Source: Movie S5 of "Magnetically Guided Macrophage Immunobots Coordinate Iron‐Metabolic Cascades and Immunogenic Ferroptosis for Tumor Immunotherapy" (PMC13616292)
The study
The authors load mouse bone marrow-derived macrophages with 5 µm silica particles half-coated with magnetic FePt and carrying LPS. They call the loaded cells immunobots and test how magnetic fields act on their movement and delivery for tumour therapy.

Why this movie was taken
It is part of a test under flow. Immunobots stained with CFSE (green) are suspended in serum and perfused through a straight cylindrical PDMS channel, 300 µm inner diameter, with a permanent magnet placed next to it to make a field gradient across the channel. Fluorescence stereo microscope. Nine panels: rows are wall shear stress 0.58, 1.15 and 2.30 dyn/cm² (mean flow 1.8, 3.6 and 7.2 mm/s); columns are field strength 250, 50 and 10 mT, left to right. Scale bars 100 µm. The coloured lines (magenta, blue, red, cyan) are overlays that are not explained. The side of the magnet, the flow direction and the frame timing are not stated, and no clock is printed.

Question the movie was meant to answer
How does the distribution of the green signal in the channel change over time, if at all, and does it differ with field strength and shear stress?

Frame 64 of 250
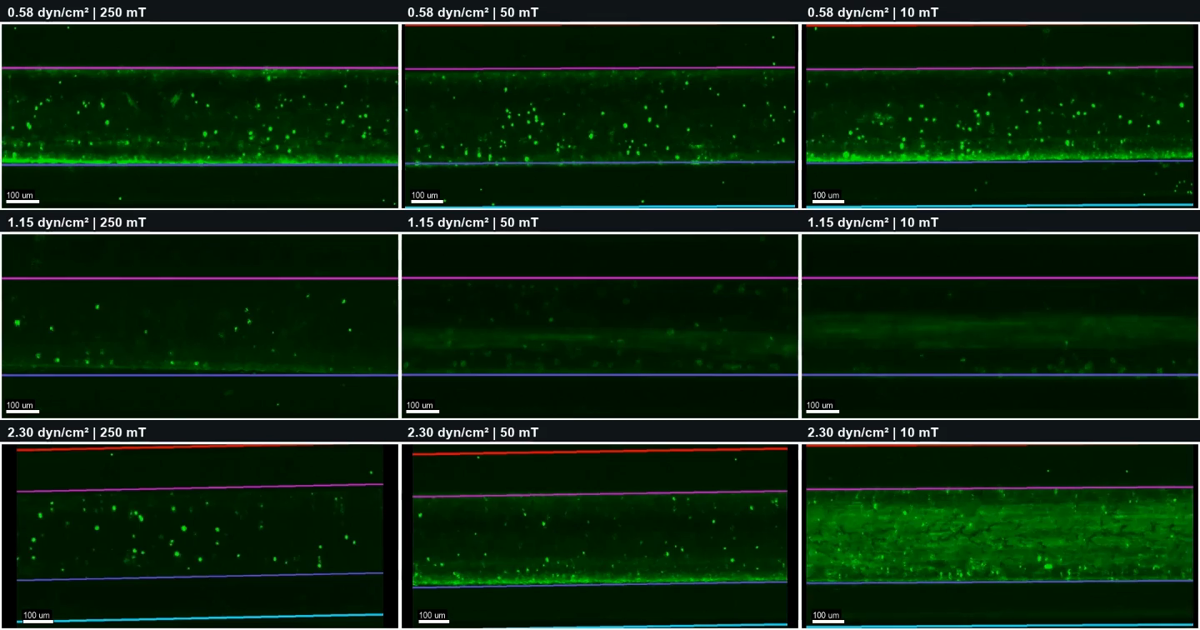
The system is a suspension of living macrophages, each meant to carry engulfed particles that act as its magnetic handle. CFSE binds proteins inside the cells, so its signal reports where cells are, not whether they hold a particle or respond to LPS. Flow carries the cells along the channel, fastest at the centre and slowest near the wall. The field gradient should pull loaded cells sideways against viscous drag; at a wall, magnetic force and any adhesion must resist shear. The experiment varies both sides of that contest, at shear stresses within the range used to mimic venules [PMC4052238].

This is the first image of the recording, and the nine panels do not start from the same state. At 2.30 dyn/cm² with 10 mT, and at 1.15 with 50 and 10 mT, streaked signal already fills the lumen or its centre, so cells are already flowing. The other six show separate, sharp, probably resident cells in a dark lumen. A thin line of signal hugs one wall at 0.58 with 250 and 10 mT and at 2.30 with 50 mT, faintly at 1.15 with 250 mT, and not at 2.30 with 250 mT. These residents were there before recording began, perhaps from loading or an earlier run, so they cannot yet show a field effect.

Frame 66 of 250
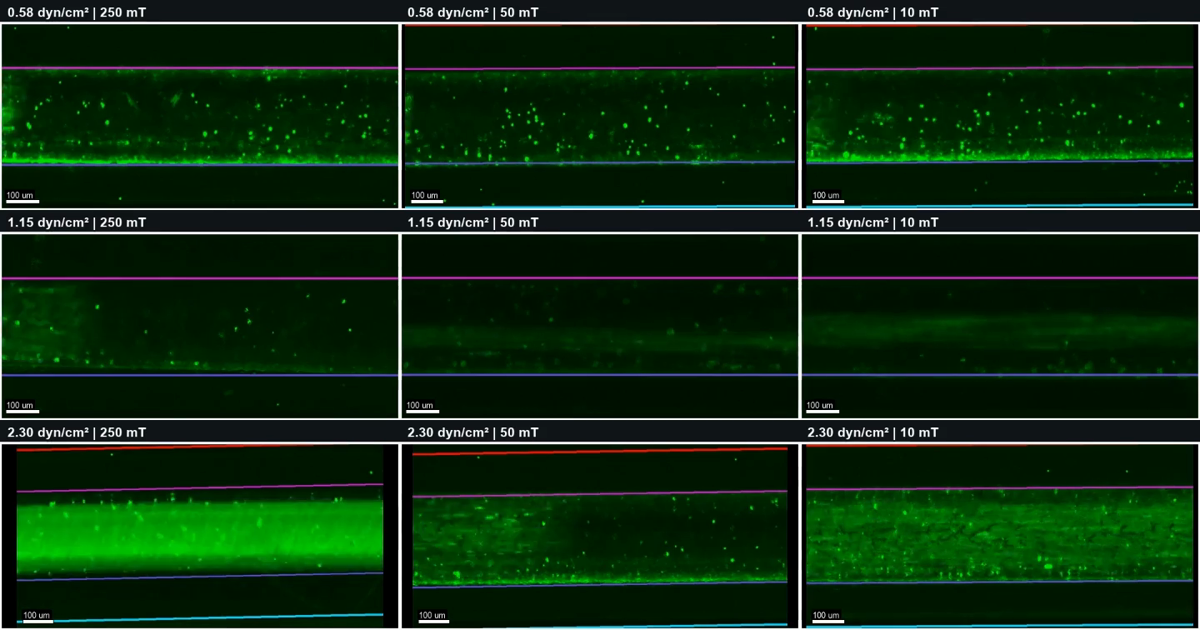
A suspension of macrophages is now reaching the field in five panels, apparently carried from the left, so flow probably runs left to right. The leading signal is at the entry edge in all three 0.58 panels, about 250 µm in at 1.15 with 250 mT, and roughly two-fifths of the way across at 2.30 with 50 mT; at 2.30 with 250 mT it has already crossed the whole view. This reach fits faster transport at higher shear, though start times may differ. The 2.30/250 mT glow is probably dense, fast cells blurred together, dimmer beside both walls, with no clear band against either. Many resident cells, notably at 1.15 with 250 mT, keep their places as the front arrives, so they are settled or attached.

The thin wall lines, and the lack of one at 2.30 with 250 mT, predate this delivery, so the response to the field has to be read from what the incoming cells do next. The two weaker-field 1.15 panels and 2.30 with 10 mT show no front because they were already streaming.

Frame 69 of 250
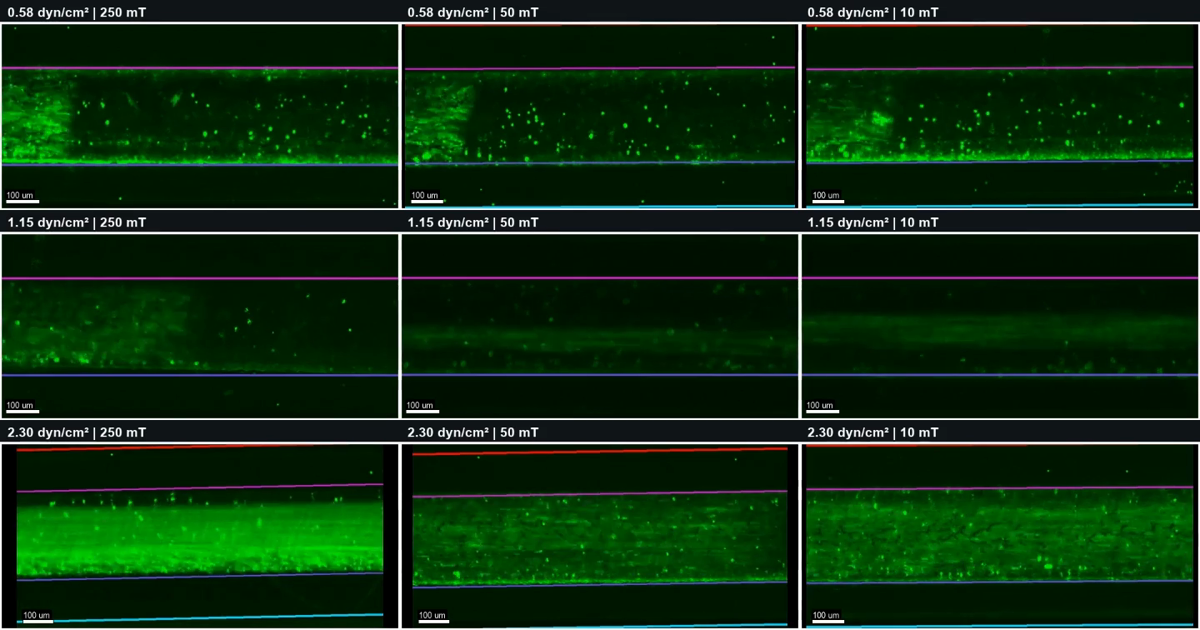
The flow carries the new macrophages downstream in the four panels where a front was visible, confirming left-to-right flow. In one step of the recording the front moves about 160–180 µm at 0.58 dyn/cm² with all three fields, about 320 µm at 1.15 with 250 mT, and at least 670 µm at 2.30 with 50 mT. These steps scale close to 1:2:4, like the stated mean flows, so shear sets the pace, with no visible braking by the field. If the fronts travel at the mean speed, one step lasts about 0.09 s. The streaks behind the fronts are probably cells moving during the exposure. Laminar flow should stretch a dye-like front into a pointed nose, so these blunt edges suggest a plug or meniscus of fluid entering the channel.

At 2.30 with 250 mT, distinct cells now fill the previously dim margin on the side where other panels have wall lines, while the opposite margin stays dim. Late-arriving slow layers alone should fill both sides; a sideways pull, perhaps magnetic, fits better, though uneven delivery remains possible. Cells already held ahead of the fronts stay put.

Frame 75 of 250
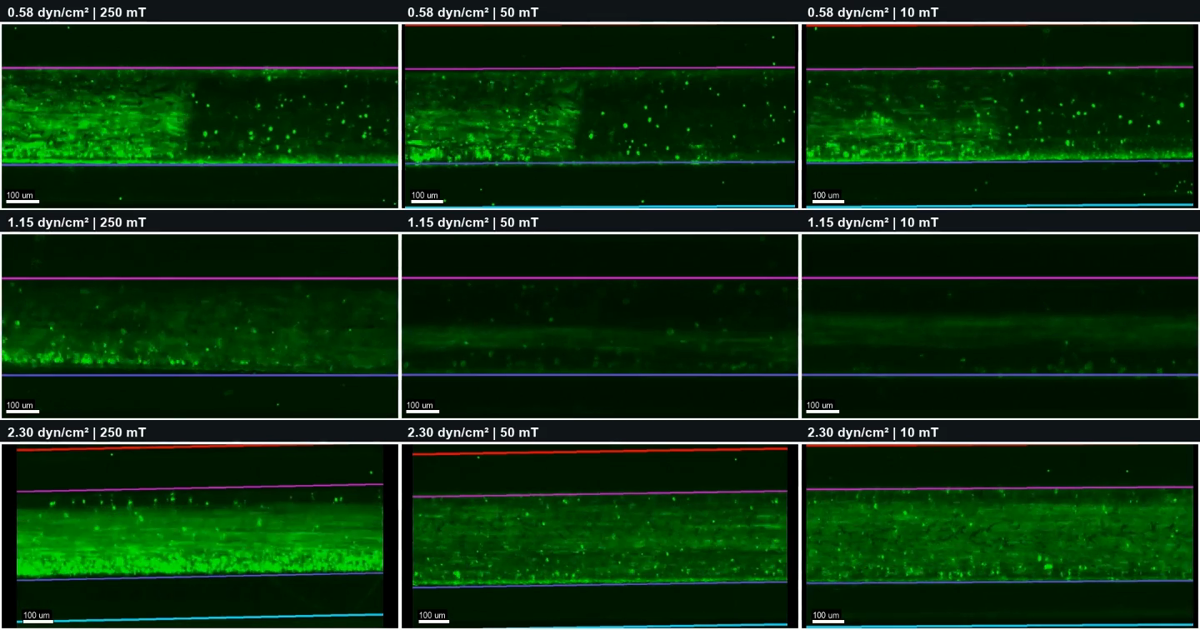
Cells are now massing at one wall at 2.30 dyn/cm² with 250 mT: the macrophages on the same side as the other panels' wall lines have thickened into a packed layer about a quarter of the channel deep, while the opposite margin stays dim. This strengthens the case for a sideways pull, since 50 and 10 mT at this shear show no comparable layer, though that panel also carries a denser supply. At 1.15 with 250 mT, more distinct cells line the same wall upstream as the front leaves the view.

The 0.58 fronts advance about 350 µm at every field strength, and the 1.15 front about twice as fast, so flow sets axial transport. At the stated mean speed this interval lasts only about 0.2 s, too short for crawling; the cells are probably passive cargo. Resident cells keep their places but lose about half their sharp contrast just as a front passes over them, while those ahead are unchanged. The medium around them has probably changed, as when serum replaces air or another fluid, which would also explain the blunt edges. The weaker-field 1.15 panels barely change.

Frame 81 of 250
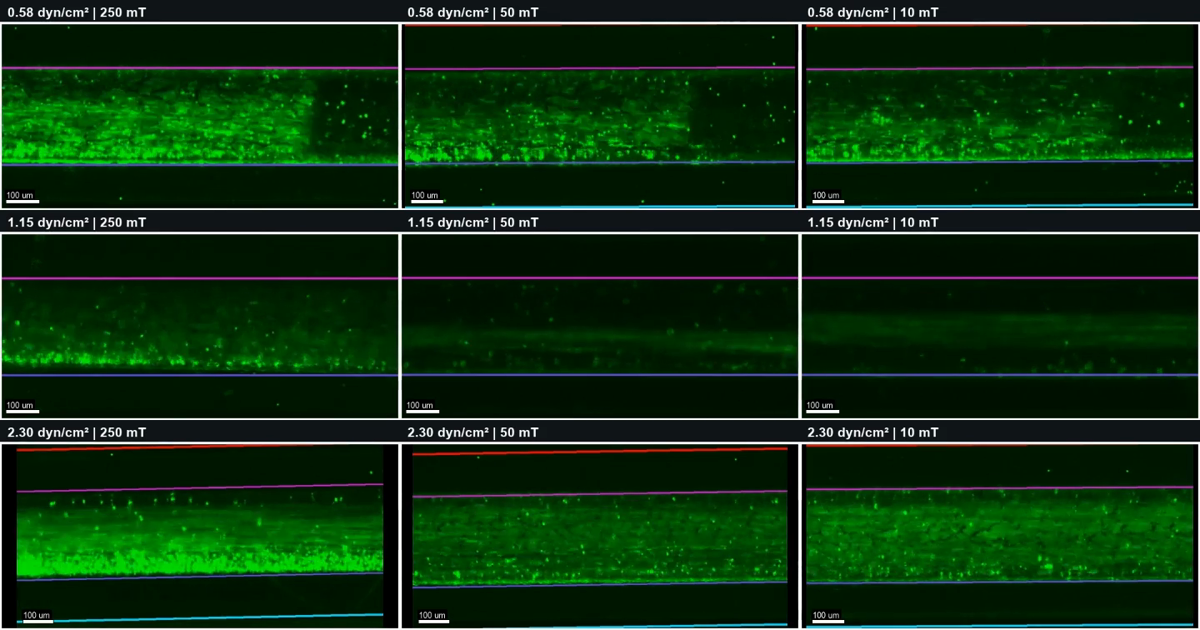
At 250 mT, the near-wall macrophage layer is persisting or growing as the passing stream thins. At 2.30 dyn/cm², the packed layer stays bright while the glow above it fades, and at 1.15 distinct cells now line the same wall across the whole view, although the lumen has dimmed. Slow near-wall flow would bring late cells to both sides, so this one-sided build-up favours a magnetic pull towards slow fluid, where drag is weaker. Whether these cells are stuck or just moving slowly is unresolved. A few cells near the opposite wall at 2.30 keep their places; they may be adherent, or lack particles.

At 0.58, the fronts advance another 330–400 µm at all three field strengths, at a steady pace, so the field still does not visibly brake axial transport. New cells also collect at the same wall behind these fronts, even at 10 mT; slower flow may give a weak pull longer to act, but uneven delivery could also contribute. The weaker-field panels at 1.15 and 2.30 show no comparable layer.

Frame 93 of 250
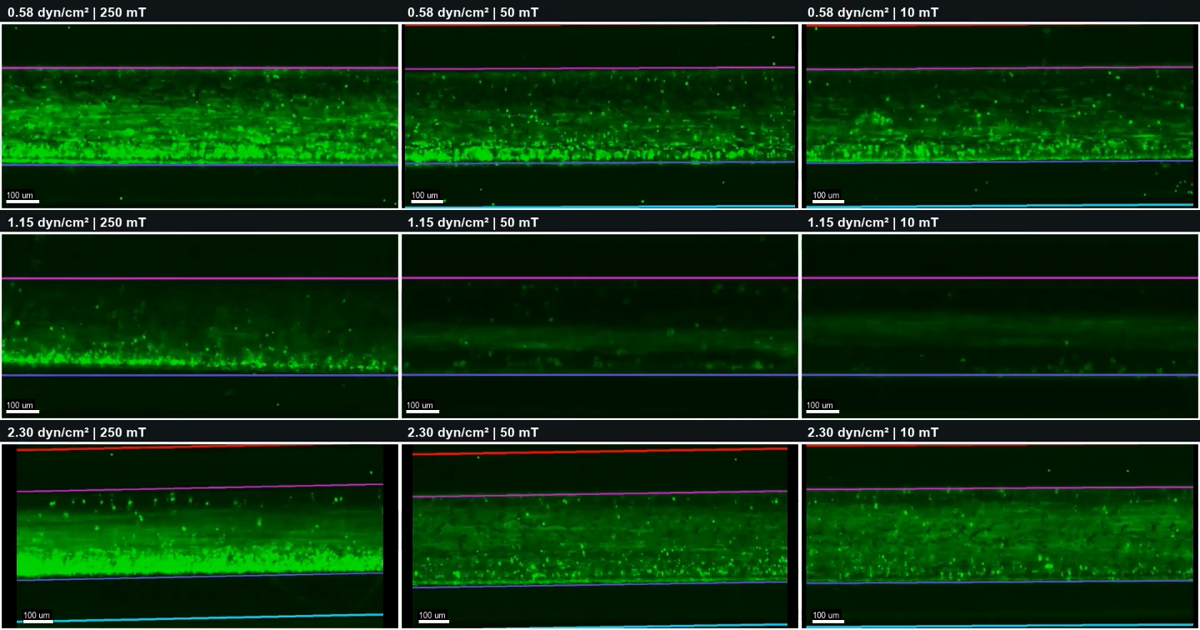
Macrophages keep accumulating at the same wall in both faster 250 mT panels, even though the stream supplying them has thinned. At 1.15 dyn/cm², separate near-wall cells become a nearly continuous line, densest upstream and sparser downstream. At 2.30, the layer packs until single cells are hard to resolve, as the glow above it weakens. Gain at the wall while the lumen dims suggests that cells are being retained or greatly slowed. The upstream bias probably means the most strongly pulled cells are captured first, though magnet position could also produce it.

At 0.58, the fronts have left the view at all three fields, and cells build up behind them: a thick band at 250 mT, a thinner one at 50 and a patchier one at 10. This order fits a field-dependent pull, but the 250 mT stream is also the densest. At 2.30 with 50 mT there is no packed layer, but distinct near-wall cells have become more numerous since the front passed, now most clearly downstream. That is a first sign of capture there; 10 mT at this shear stays spread across the lumen. The weaker-field 1.15 panels barely change.

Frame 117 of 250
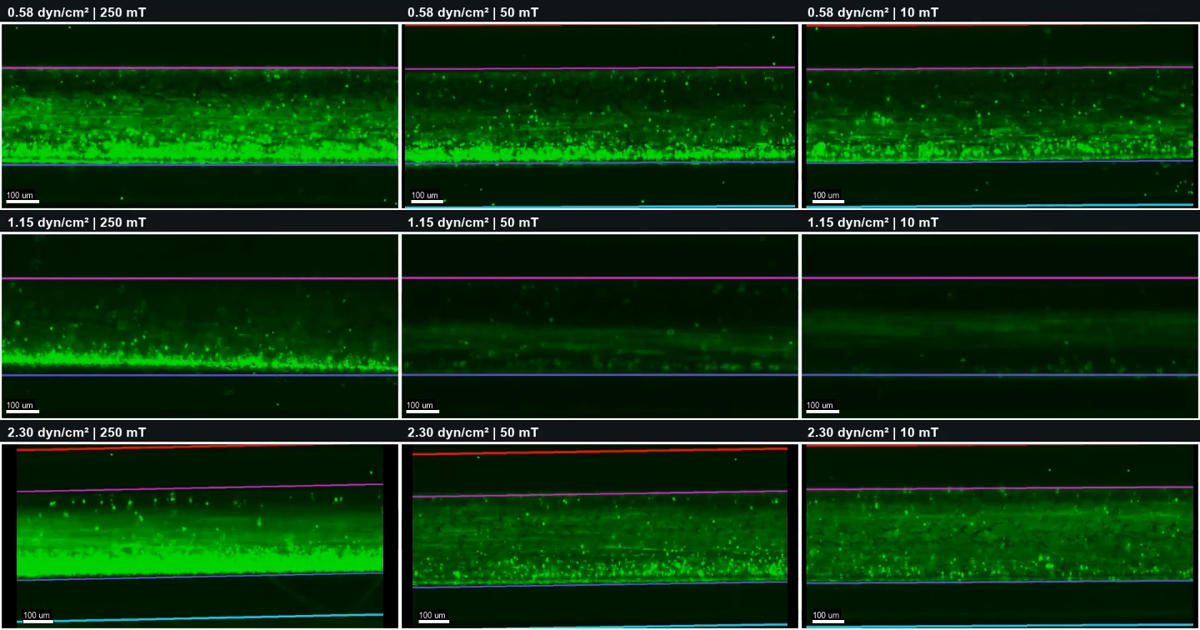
At 250 mT, the captured macrophages are being held against the flow and new arrivals are packing in among them. At 1.15 dyn/cm², recognisable cells in and just above the wall line keep their places while the gaps between them fill, making the line nearly continuous; this favours retention over slow drift. It still thins downstream, as expected if upstream capture depletes the supply. At 2.30, the layer deepens slightly and is too bright to count cells. The glow above it recovers somewhat, so the supply has not simply kept fading.

At 0.58, the bands consolidate at every field: nearly solid at 250 mT, almost continuous at 50, still patchy at 10. Longer transit probably lets a weak pull, perhaps with settling, bring cells to the wall. At 2.30 with 50 mT, near-wall cells keep becoming denser, mostly in the downstream two-thirds; 10 mT stays spread across the lumen. At 1.15 with 50 mT, a sparse row of cells is now starting along the same wall, mostly downstream, beneath a faint central stream. With 10 mT at this shear, a stream of similar brightness adds none.

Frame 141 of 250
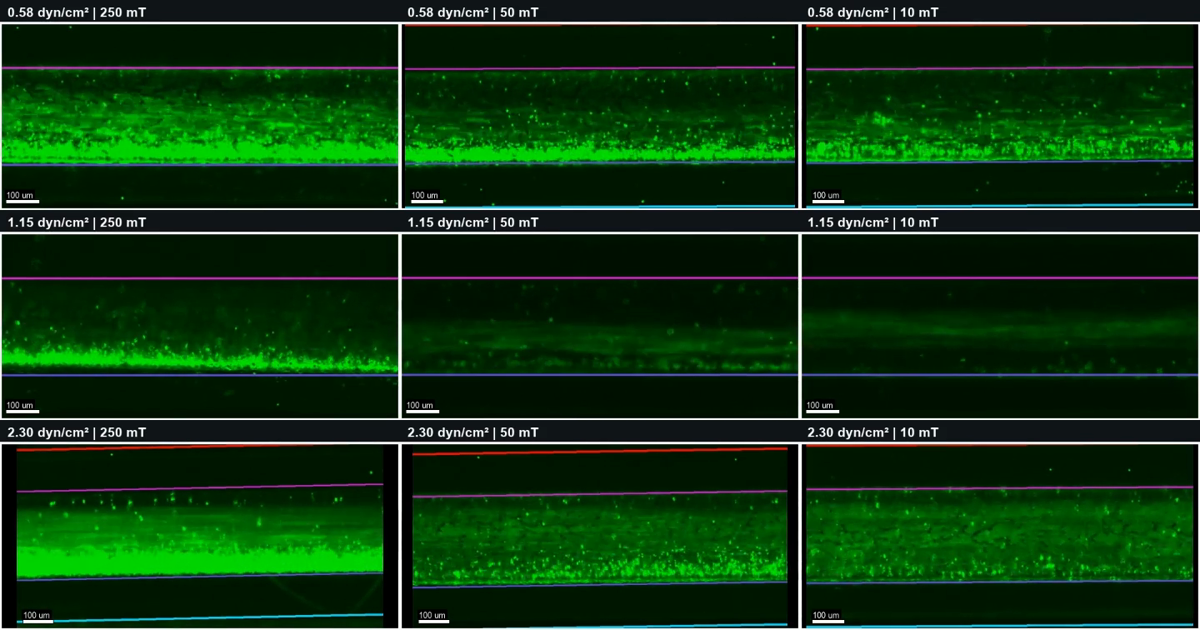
Capture is slowing at 250 mT but continuing in the weaker fields. At 1.15 dyn/cm² with 250 mT, the wall line fills in and thickens by several micrometres, and recognisable cells just above it still hold their places. Its lumen carries only a faint haze, so supply probably limits further growth. At 0.58 with 250 mT, a dense stream still passes over a more solid band, so many cells escape capture here, perhaps because they ride too far from the wall or carry too few particles. At 2.30 with 250 mT the layer barely changes, though saturated signal could hide packing.

At 2.30 with 50 mT, near-wall cells increase again, mainly downstream, opposite to the upstream bias at 1.15 with 250 mT. A weaker pull in faster flow should need a longer path to bring cells to the wall, although magnet position could also explain this. The row at 1.15 with 50 mT grows in the same way, densest downstream. At 0.58, the 10 mT band gains cells as steadily as before and deepens, and the 50 mT band fills in further. At 2.30, 10 mT still shows no clear layer.

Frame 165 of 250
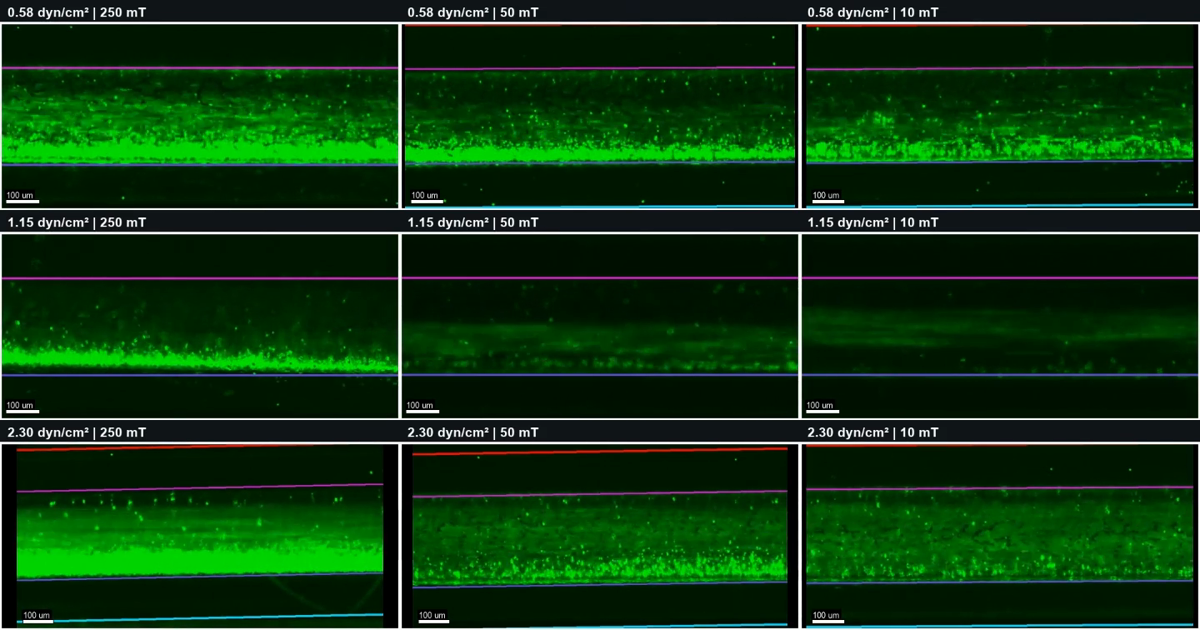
The strongest-field macrophage layers are nearing a steady state, while the weaker fields keep adding cells. At 0.58 and 2.30 dyn/cm² with 250 mT the layers change little, although saturation could hide packing. At 1.15 with 250 mT, captured cells stay held and the line still deepens slightly, more downstream than upstream, so its taper softens; the faint haze in the lumen is evidently still a supply.

At 0.58 with 10 mT, the band thickens by several micrometres as clumps and gaps along the wall rearrange, while a cluster higher in the lumen keeps its place. Some wall cells are probably being nudged along or exchanged rather than firmly held. Many clumps stand upright from the wall, perhaps because magnetised cells chain together, though crowding could do this too. At 50 mT, near-wall cells increase at both 1.15 and 2.30, still mainly downstream.

At 2.30 with 10 mT, the stream begins to dim in the half of the lumen away from the capture wall while the nearer half holds. That is a first sign of asymmetry there, but no layer forms. At 1.15 with 10 mT, the central stream brightens slightly without adding to the few stationary wall cells, so capture is negligible.

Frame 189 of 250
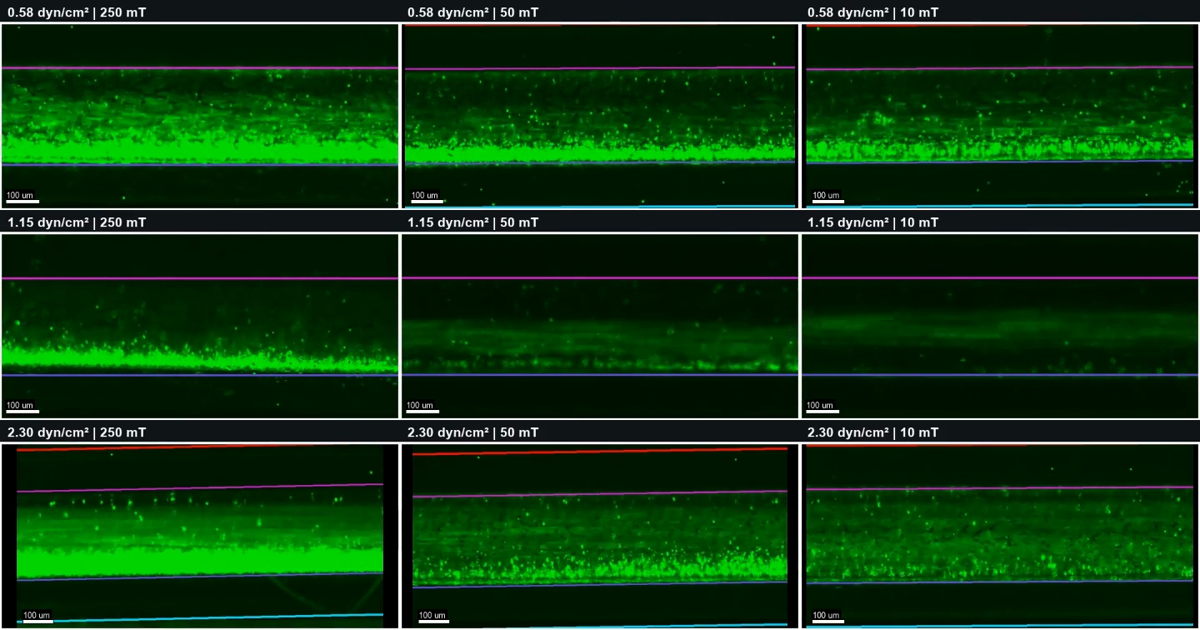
The 250 mT macrophage layers hold near a plateau while the weaker fields continue to capture. At 2.30 dyn/cm² with 250 mT, the layer and the stream above it barely change. At 1.15 with 250 mT, recognisable cells along and just above the wall line stay in place beneath a dim lumen, which supports retention, although saturation could hide exchange within the packed layers.

At 1.15 with 50 mT, capture itself can be followed. A bright cell or clump glides downstream along the wall, covering about 30 µm in one step of the recording against about 300 µm for the front at this shear, slows over the next few steps, and stops in the row. So cells probably reach the wall, slide or roll in slow fluid, and then arrest; the row grows, densest downstream.

At 0.58 with 250 mT, streaked cells still pass over the band with little net gain, so capture there is not limited by supply alone; many are probably too weakly magnetic or too far from the wall. With 10 mT, the band keeps filling. At 2.30, the 50 mT layer gains cells. With 10 mT, the far half of the lumen dims further while the half nearer the capture wall stays bright and gains a few distinct cells.

